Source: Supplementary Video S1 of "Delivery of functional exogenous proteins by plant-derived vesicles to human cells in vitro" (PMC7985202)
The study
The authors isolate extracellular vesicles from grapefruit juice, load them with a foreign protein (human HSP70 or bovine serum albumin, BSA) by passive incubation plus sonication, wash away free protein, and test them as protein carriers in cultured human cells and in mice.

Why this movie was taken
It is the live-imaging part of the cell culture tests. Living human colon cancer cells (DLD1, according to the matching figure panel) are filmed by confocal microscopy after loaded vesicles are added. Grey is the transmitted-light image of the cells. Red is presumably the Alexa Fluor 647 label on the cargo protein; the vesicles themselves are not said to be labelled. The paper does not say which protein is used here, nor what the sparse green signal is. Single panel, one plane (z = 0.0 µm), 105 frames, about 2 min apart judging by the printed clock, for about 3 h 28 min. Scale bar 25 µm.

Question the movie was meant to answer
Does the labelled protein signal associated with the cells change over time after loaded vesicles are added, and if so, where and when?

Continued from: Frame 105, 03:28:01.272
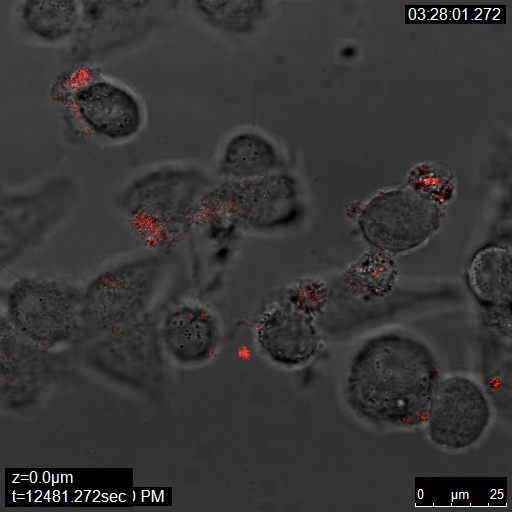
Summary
These adherent, motile cancer cells accumulate vesicle-delivered protein unevenly, as surface-bound vesicles, endosomes or both. At 0 min cargo is already present, mostly as puncta in one granular cell. The area of detectable label falls by about 80% by 26 min, probably because the focal plane shifts, and then rises through most of the rest of the movie, to about twenty times that low and nearly four times the start.

The gains come at different times in different cells. The vacuolated upper-left cell trails labelled strands at 26–64 min and gathers a dense marginal patch at 100–132 min that stays outside its rounded body to the end. The middle cell becomes labelled from 68 min, holds a cluster in its tail by 78, recovers it by 96, and keeps it in one granular region that leads its movement by 196. The curved granular cell regains label from 126 min. The right-hand granular body brightens sharply at 174–178 min, and lower-left cells gain puncta late. The large cell's compact spot comes and goes, as expected of a compartment crossing the focal plane. Meanwhile cells round up, re-spread and break contacts, often without visible cargo gain.

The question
Yes: cell-associated label changes over time. After the early drop it increases, first modestly at 28–40 min, with little net change to about 84, then strongly from about 90 min and most of all at 180–208. It does so in granular and peripheral regions of most labelled cells, but hardly at all in the small round neighbour.

Part of this is shared and may be optical: all labelled groups rise together at 90–92 min, and several at 178–184. However, later gains are staggered between cells, transmitted-light detail does not sharpen as label rises, and bleaching would lower the signal, so a real increase is the best reading. Focus and movement still prevent a measured uptake rate. There is no baseline before addition, and no free-protein or dye control. One plane cannot separate bound from internal cargo, and cytosolic delivery is not shown.

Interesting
1. Neighbouring cells differ greatly in cargo. The round neighbour presses against labelled cells at 164–208 min without visible gain, so contact transfers little. Binding or endocytosis may differ between cells; other colon cancer lines differ in how they take up exosomes (PMC5756423), though that work compared lines, not neighbours. Confidence is moderate: one cell, one plane. Track many cells through z-stacks with membrane and endocytic markers.

2. Cargo stays with a particular granular or peripheral region as cells move (78–96, 122, 164 and 208 min). It may be held in clustered endosomes or bound to retracting membrane. I am fairly sure of the association, but not of the mechanism. Surface-label quenching or protease stripping, Rab5/LAMP1 markers and myosin inhibition would test this.

3. Vacuole-rich granular bodies hold label, strongly in the right-hand one from 176 min, beside a cell body with little. They could be stressed, blebbing regions or attached dying fragments that bind cargo passively. Confidence is low, because focus changes their appearance. Annexin V, a viability dye and labelled protein without vesicles would help.

